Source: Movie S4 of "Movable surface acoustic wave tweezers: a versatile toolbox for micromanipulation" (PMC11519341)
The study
The authors build a device in which transducers on a lithium niobate substrate make a standing surface acoustic wave field that passes through a liquid coupling layer into a separate PDMS microchannel. The substrate sits on an XY stage, so the field can be shifted relative to the channel. They test it on particles, bubbles, droplets, cells and small organisms.

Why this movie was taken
It belongs to the tests using an air bubble as a tool near cells. The cells are most likely human leukemia monocytic THP-1 cells in culture medium, unlabelled, in a single transmitted-light microscope view. The large dark disc with a bright centre is the air bubble; small round objects include cells. A printed ellipse marks "Targeted Cells". Related experiments used 7.2 W input power; one had medium flowing at about 100 µm/s, but whether this clip is that one is unsure. No clock or scale bar is visible in the frames supplied.

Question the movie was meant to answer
How do the marked cells and the other cells in view behave when a bubble is placed in the movable acoustic field near them?

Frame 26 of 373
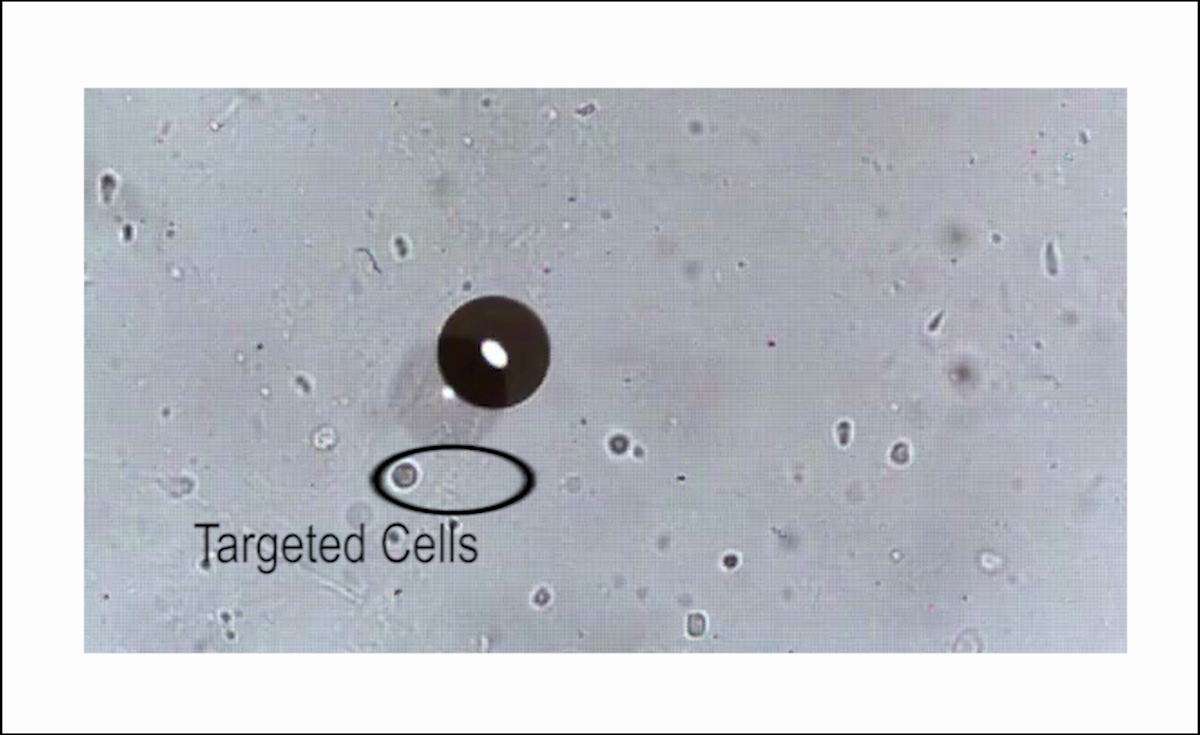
The system is a suspension of cells, most likely THP-1 monocytes, sharing a fluid channel with an air bubble that sound can drive. THP-1 cells normally grow unattached in suspension (PMC5666497) and rounded, held in shape by cortical actin under membrane tension, so with little or no anchorage they should go wherever fluid drag and acoustic forces push them. Cells are only slightly denser and stiffer than medium, so sound pushes them weakly. A gas bubble is far more compressible: in another device an oscillating bubble stirred microstreaming and exerted a secondary radiation force, and together these drew cells to its surface (PMC6724477). The title card gives the aim as using the bubble to collect moving cells, so the test is whether it does that to the marked cells, and how far its influence reaches.

For now, the bubble and cells are separate. One round, smooth-edged cell is clear within the marked zone, less than a bubble diameter from the bubble's surface, with an outline that suggests an intact membrane, though no viability marker tests this. Other bodies are scattered without rows or a ring around the bubble, so no acoustic patterning is evident. A faint disc set off from the marked cell just as the bubble's pale image is from the bubble is its reflection, not another cell; other blurred bodies may lie at other depths, and irregular or elongated ones may be damaged cells or debris. A single frame cannot show whether the field is on or medium is flowing.

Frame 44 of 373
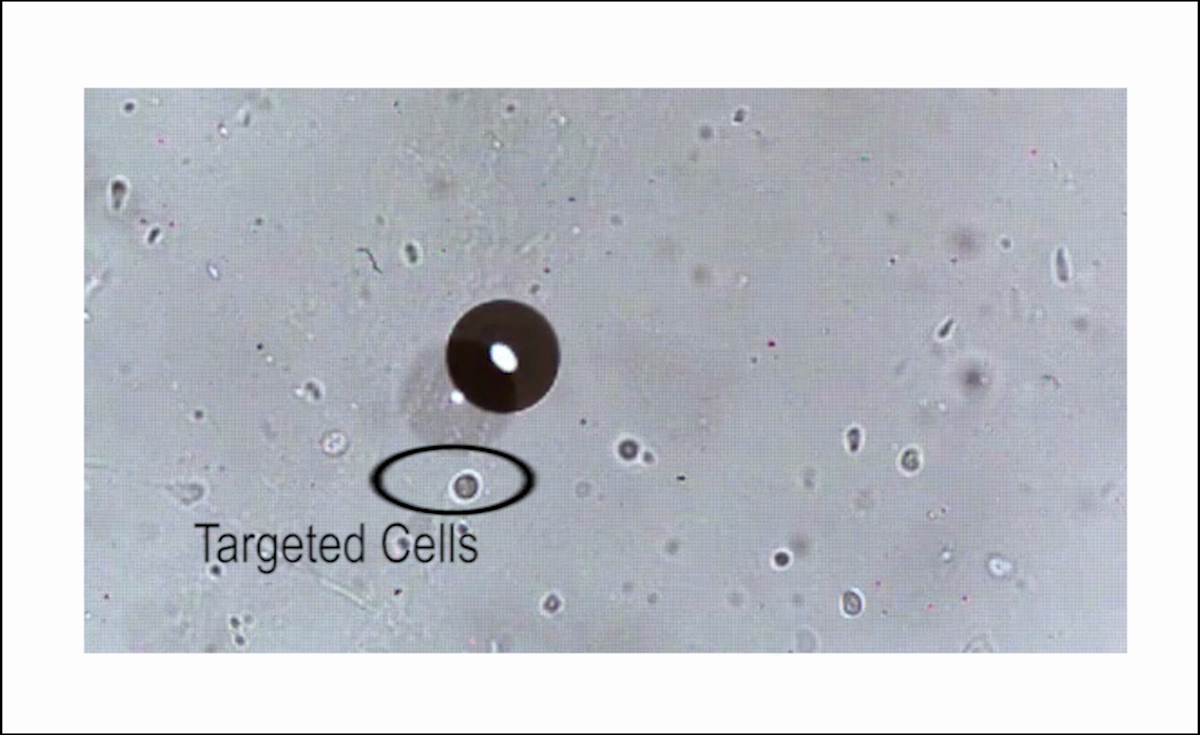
The marked cell is travelling past the bubble, most likely carried by moving medium. It remains round as it advances steadily toward the right, gaining roughly two cell diameters relative to the bubble. A few other bodies also travel that way at different speeds; one low in the view goes more than twice as far. Different heights could explain this, since liquid near a channel wall moves more slowly, and self-propelled crawling would not produce such shared, rapid drift.

Most other bodies keep their spacing to the bubble, so they are probably settled on or stuck to a wall. This qualifies my earlier expectation that cells here would be freely carried. Midway, bubble and stationary bodies jump together by a small, equal step, suggesting the channel shifted in the view.

The marked cell nears the bubble only along its path; its sideways gap does not close. Capture is therefore not evident, though a weak acoustic push or background streaming remains possible.

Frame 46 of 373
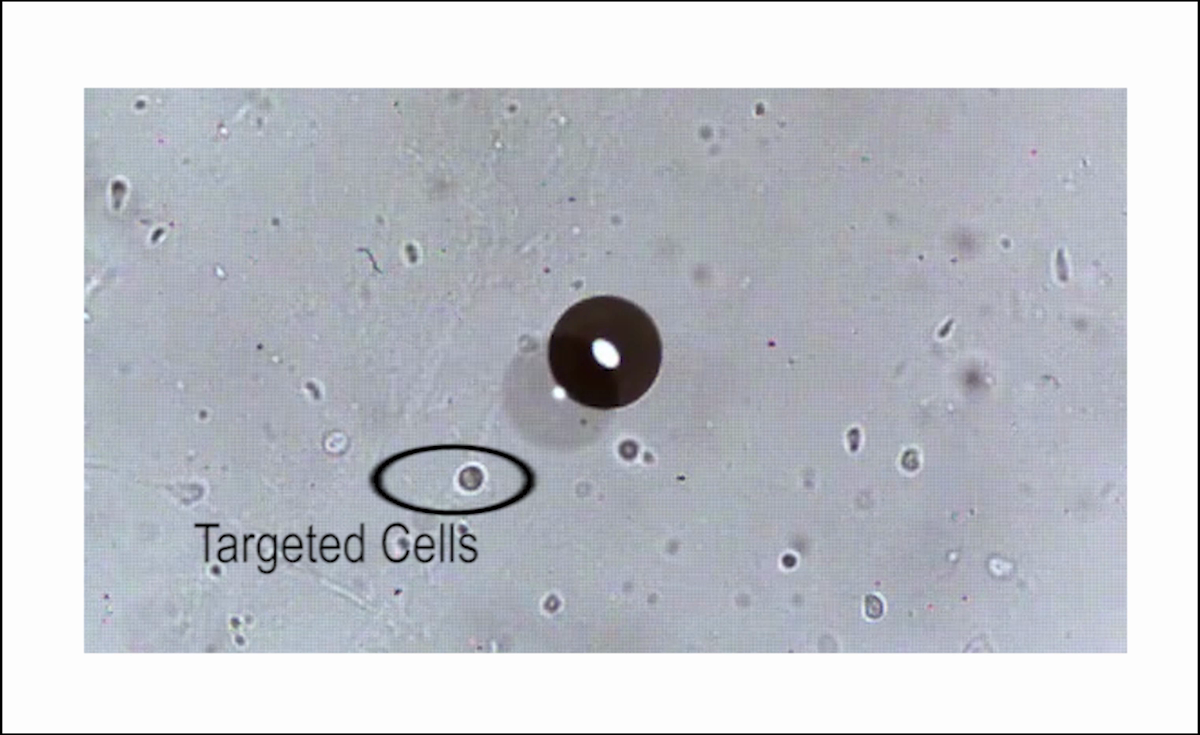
The bubble has broken away from its resting place and outrun the marked cell. It first moves slightly sideways, then jumps almost one bubble diameter in the drift direction, while most bodies stay put, so this is not the shared channel shift noted earlier. An acoustic force newly acting on the gas, or a field moved by the stage, probably drives it. Flow that freed the bubble from a wall is an alternative.

The marked cell advances only about a quarter of its diameter downstream and is deflected a little farther toward the bubble's path. Liquid displaced by the bubble could cause this, as could weak acoustic attraction; their separation grows, so the cell is not captured.

One small body beside the bubble moves forward with it but lags, as entrainment would predict. The cell-sized pair the bubble now approaches has not budged, supporting wall attachment. A body the bubble had been hiding comes into view, so the two probably occupied different depths.

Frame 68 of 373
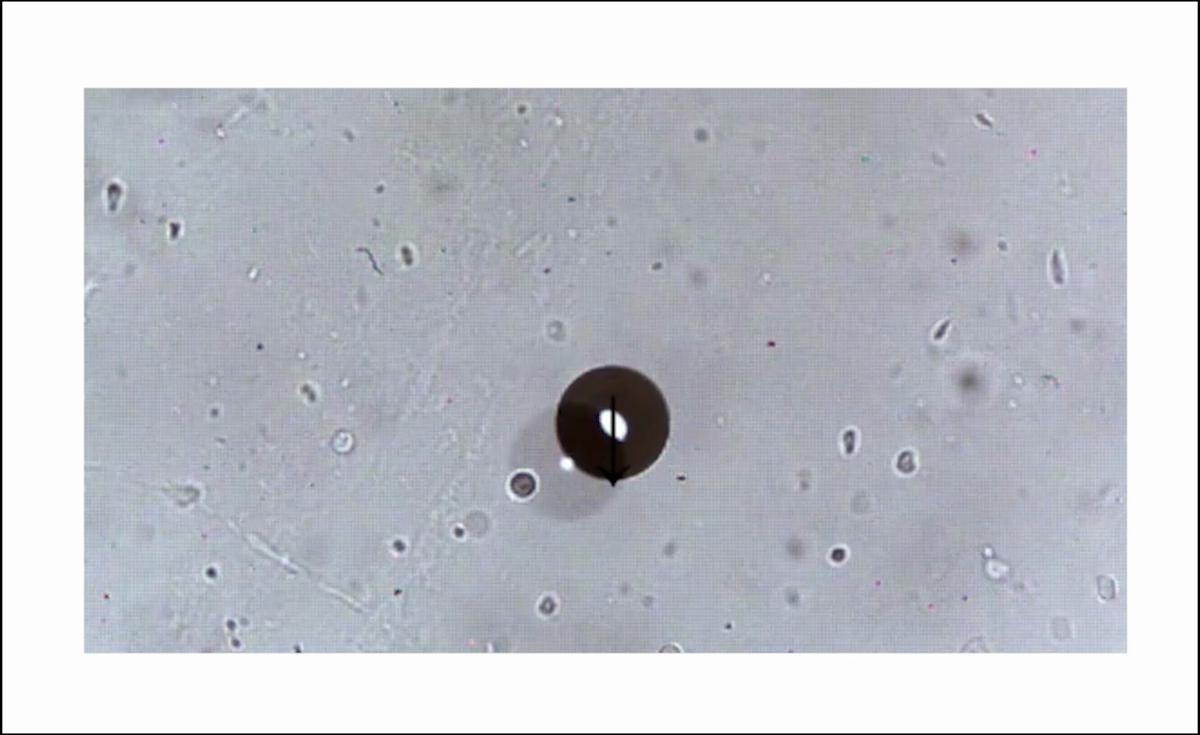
The bubble is now being held and then relocated, most likely by the acoustic field, because it stays almost still against the drift and then moves quickly across it by just over half its diameter, along the drawn arrow. Settled bodies do not follow, so this is not a channel shift. The hold and crosswise move weaken my earlier alternative that flow drives the bubble.

The marked cell keeps drifting downstream and slows late. A drifting body far from the bubble slows too, so weaker flow is a better explanation than braking by the bubble. When the bubble moves, the cell shifts about a third of its diameter the same way, while that distant body does not. Displaced liquid or local streaming probably pushes it, with weak acoustic force also possible. Their gap roughly halves, mainly through the bubble's approach. Capture is not shown, and the cell remains round and smooth-edged.

The bubble now covers the stationary pair's position, so whether it passed over or displaced them is unclear.

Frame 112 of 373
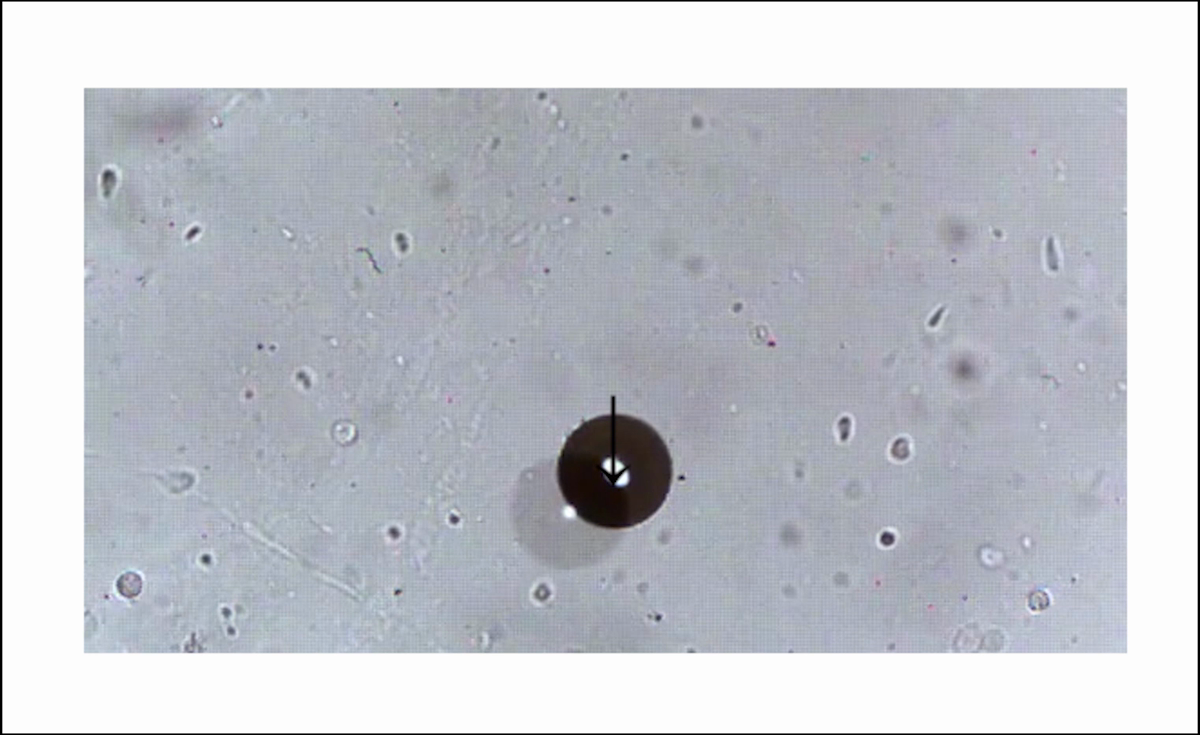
The marked cell has reached the bubble and disappeared beneath or above it, so contact or capture is now possible but not demonstrated. The bubble first finishes its move along the arrow, then holds nearly still. Meanwhile the cell moves about one diameter toward it, overlaps its rim, slows and is gradually hidden. The bubble bulges at mid-height, so the cell could touch its curved surface or simply pass at another depth. The cell was already drifting this way, but just before contact it travels more than one and a half times as fast as a drifting cell far away, which suggests that short-range attraction or microstreaming near the bubble helped. It has not emerged, though at its last speed it could still be crossing unseen.

Most clear drifting cells slow, supporting weakening flow. A faint cell passing upstream of the arrow's path instead speeds up, perhaps lifted into faster liquid or caught in streaming. Late on, the channel shifts slightly; the bubble moves about twice as far the same way, suggesting that its trap has begun to move too. Settled bodies do not gather around it, so any pull remains short-ranged or too weak to free them.

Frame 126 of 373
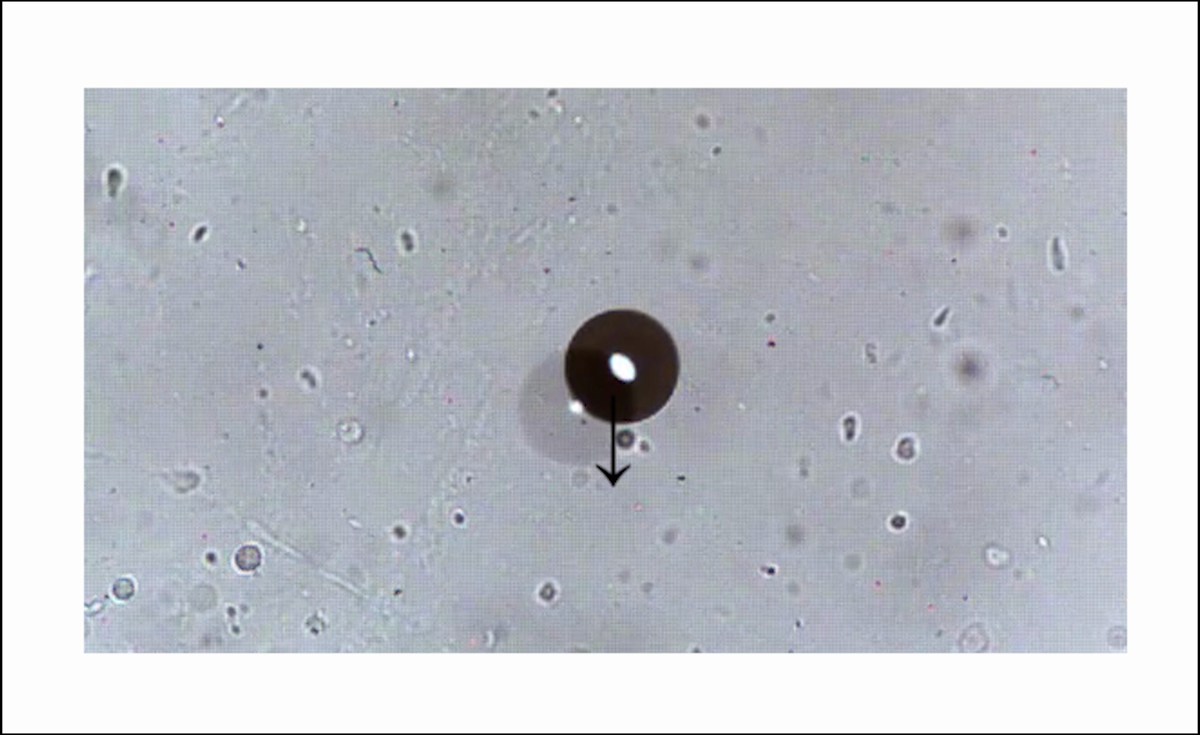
The acoustic trap is probably being carried back the other way. The bubble barely moves at first, then travels almost one diameter opposite to the drawn arrow, quickly and then more steadily, while settled bodies shift only slightly with the channel. The bubble gains no real ground downstream although drifting cells advance about a bubble diameter. That continuing drift shows the flow I thought was weakening has not stopped, and supports an acoustic hold on the bubble against it.

As the bubble withdraws, a round cell-sized body and a smaller companion appear at its trailing edge. They have the same shape and the same place in the channel as the stationary pair it covered earlier, so the bubble passed over or under them without dislodging them, as expected if they are wall-attached. The marked cell does not reappear: no cell is left behind at its last position and none is seen leaving the downstream rim, so it has probably stayed behind the bubble's outline while the bubble moved, although capture is still unproven. Several drifting cells bend slightly across the channel, possibly from streaming or the bubble's displacement of liquid.

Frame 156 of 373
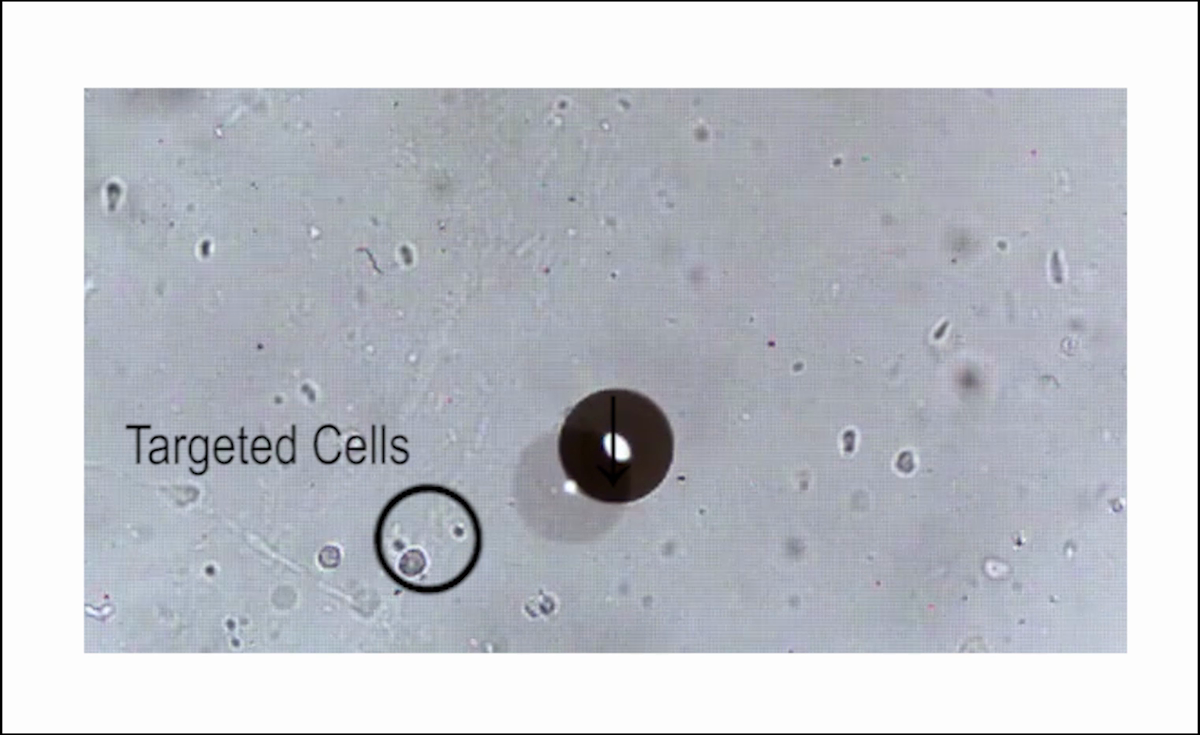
The bubble reverses and is steered back along the arrow toward the path of a new target, most likely by the moving acoustic trap. It pauses near its retreat position, then travels about two-thirds of its diameter. Until it covers them again, the uncovered pair moves only with the small channel shift, as wall-attached bodies should. The first marked cell is still not seen to leave the bubble's outline, so its fate remains unresolved.

The new circle encloses one round drifting cell and two smaller bodies that look settled. The cell has advanced about six of its own diameters, still well upstream of the bubble. A follower gains on it and drifts more strongly toward the bubble's side of the channel, perhaps in faster liquid at another height. The leader's sideways shift is small, so the bubble's own movement closes most of that gap. Weak streaming could still contribute. Meanwhile, an irregular drifting body reaches a settled one without the bubble nearby, showing that flow alone can bring bodies together.

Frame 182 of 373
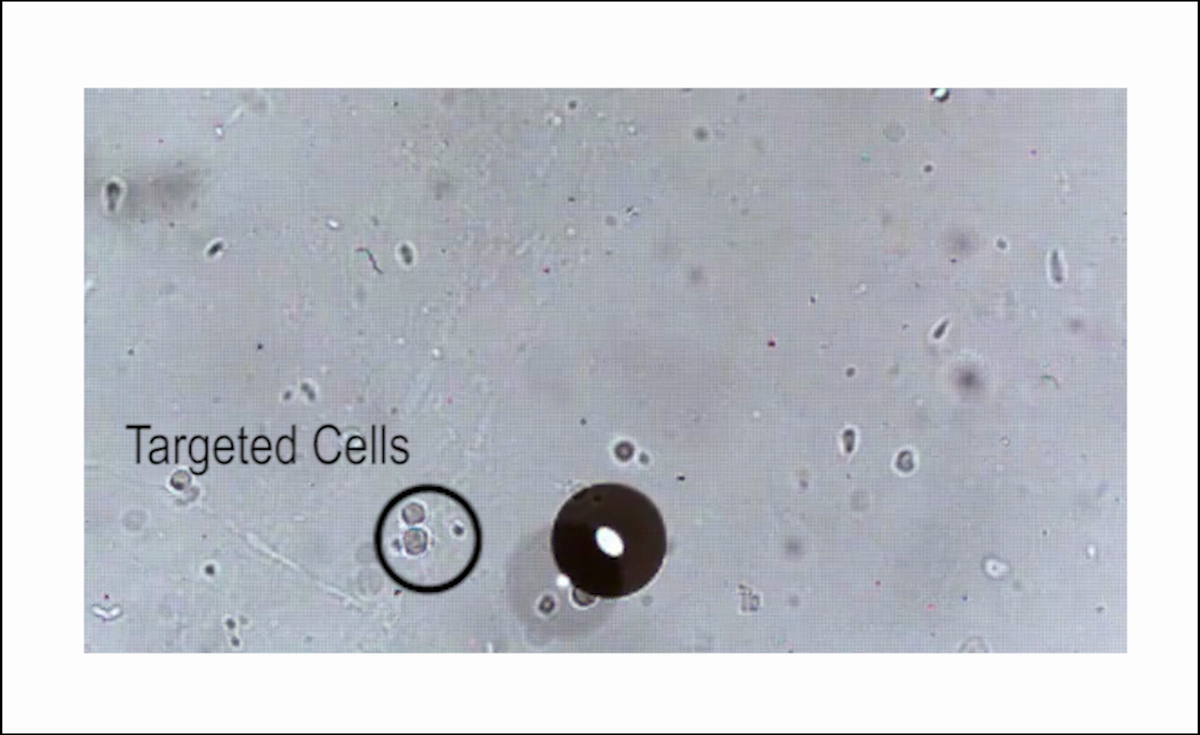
The first marked cell has most likely been riding with the bubble all along. Soon after the bubble starts along the arrow, a round cell slides out from beneath its outline at the advancing rim; none approaches from outside, and the marked cell is the only one seen to go under it. The cell then moves with the rim and slips slightly along it. This is the clearest sign of carrying so far, although the cell was hidden too long for its identity to be certain.

The bubble also seems to redirect the new targeted cells from a distance, probably by stirring a vortex in the medium; in another device such streaming reached about three bubble diameters (PMC6724477). It moves about 0.85 of its diameter along the arrow, then holds still. The leading and following cells drift downstream together until the bubble draws level. The leader then turns back upstream and across the channel while the follower curves the same way, until their outlines touch. They slow late, still short of the bubble. An irregular body continues downstream, so the flow has not reversed everywhere. An obstacle might deflect cells but should not send one back; a moving acoustic force is another possibility.

The smaller bodies inside the circle stay put, as expected if wall-attached, and the stationary pair reappears in place behind the bubble. The targeted cells remain round; contact does not establish adhesion.

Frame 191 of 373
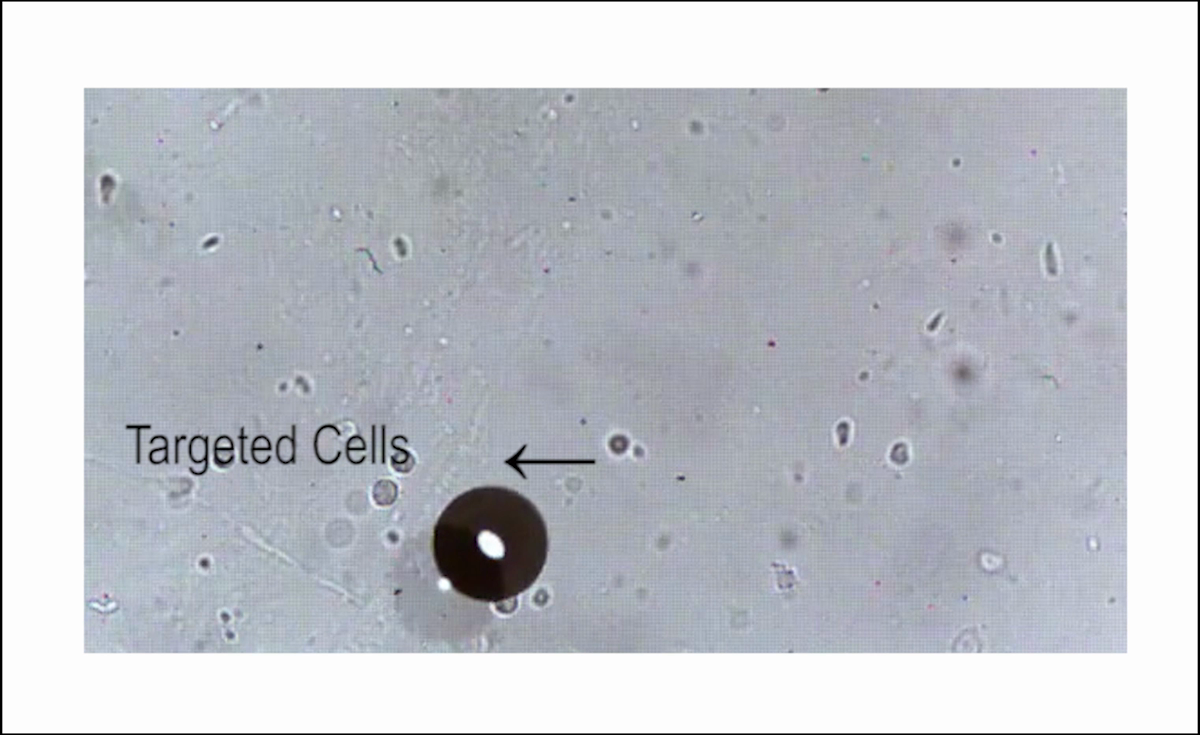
The driven bubble now pushes upstream toward the targeted cells, and they give way rather than being captured. After a pause, it accelerates about one diameter against the drift, supporting acoustic steering. The cells move about one and a half to two of their diameters across the channel, fastest as the bubble closes in. The lead cell also goes upstream by about one diameter; its partner hardly does. Liquid displaced ahead of the bubble would push them aside this way, probably with microstreaming; acoustic repulsion is less certain. Downstream drift elsewhere shows this is local.

The pair tilts and a narrow gap opens between the still-round cells, suggesting shear and showing that their contact was not lasting adhesion. The cell at the bubble's rim travels about two-thirds as far as the bubble, slipping toward its trailing side, so its carrying is loose. It passes a wall-attached body without dislodging it. A settled body beside the lead cell also stays put, moving only with the small channel shift.

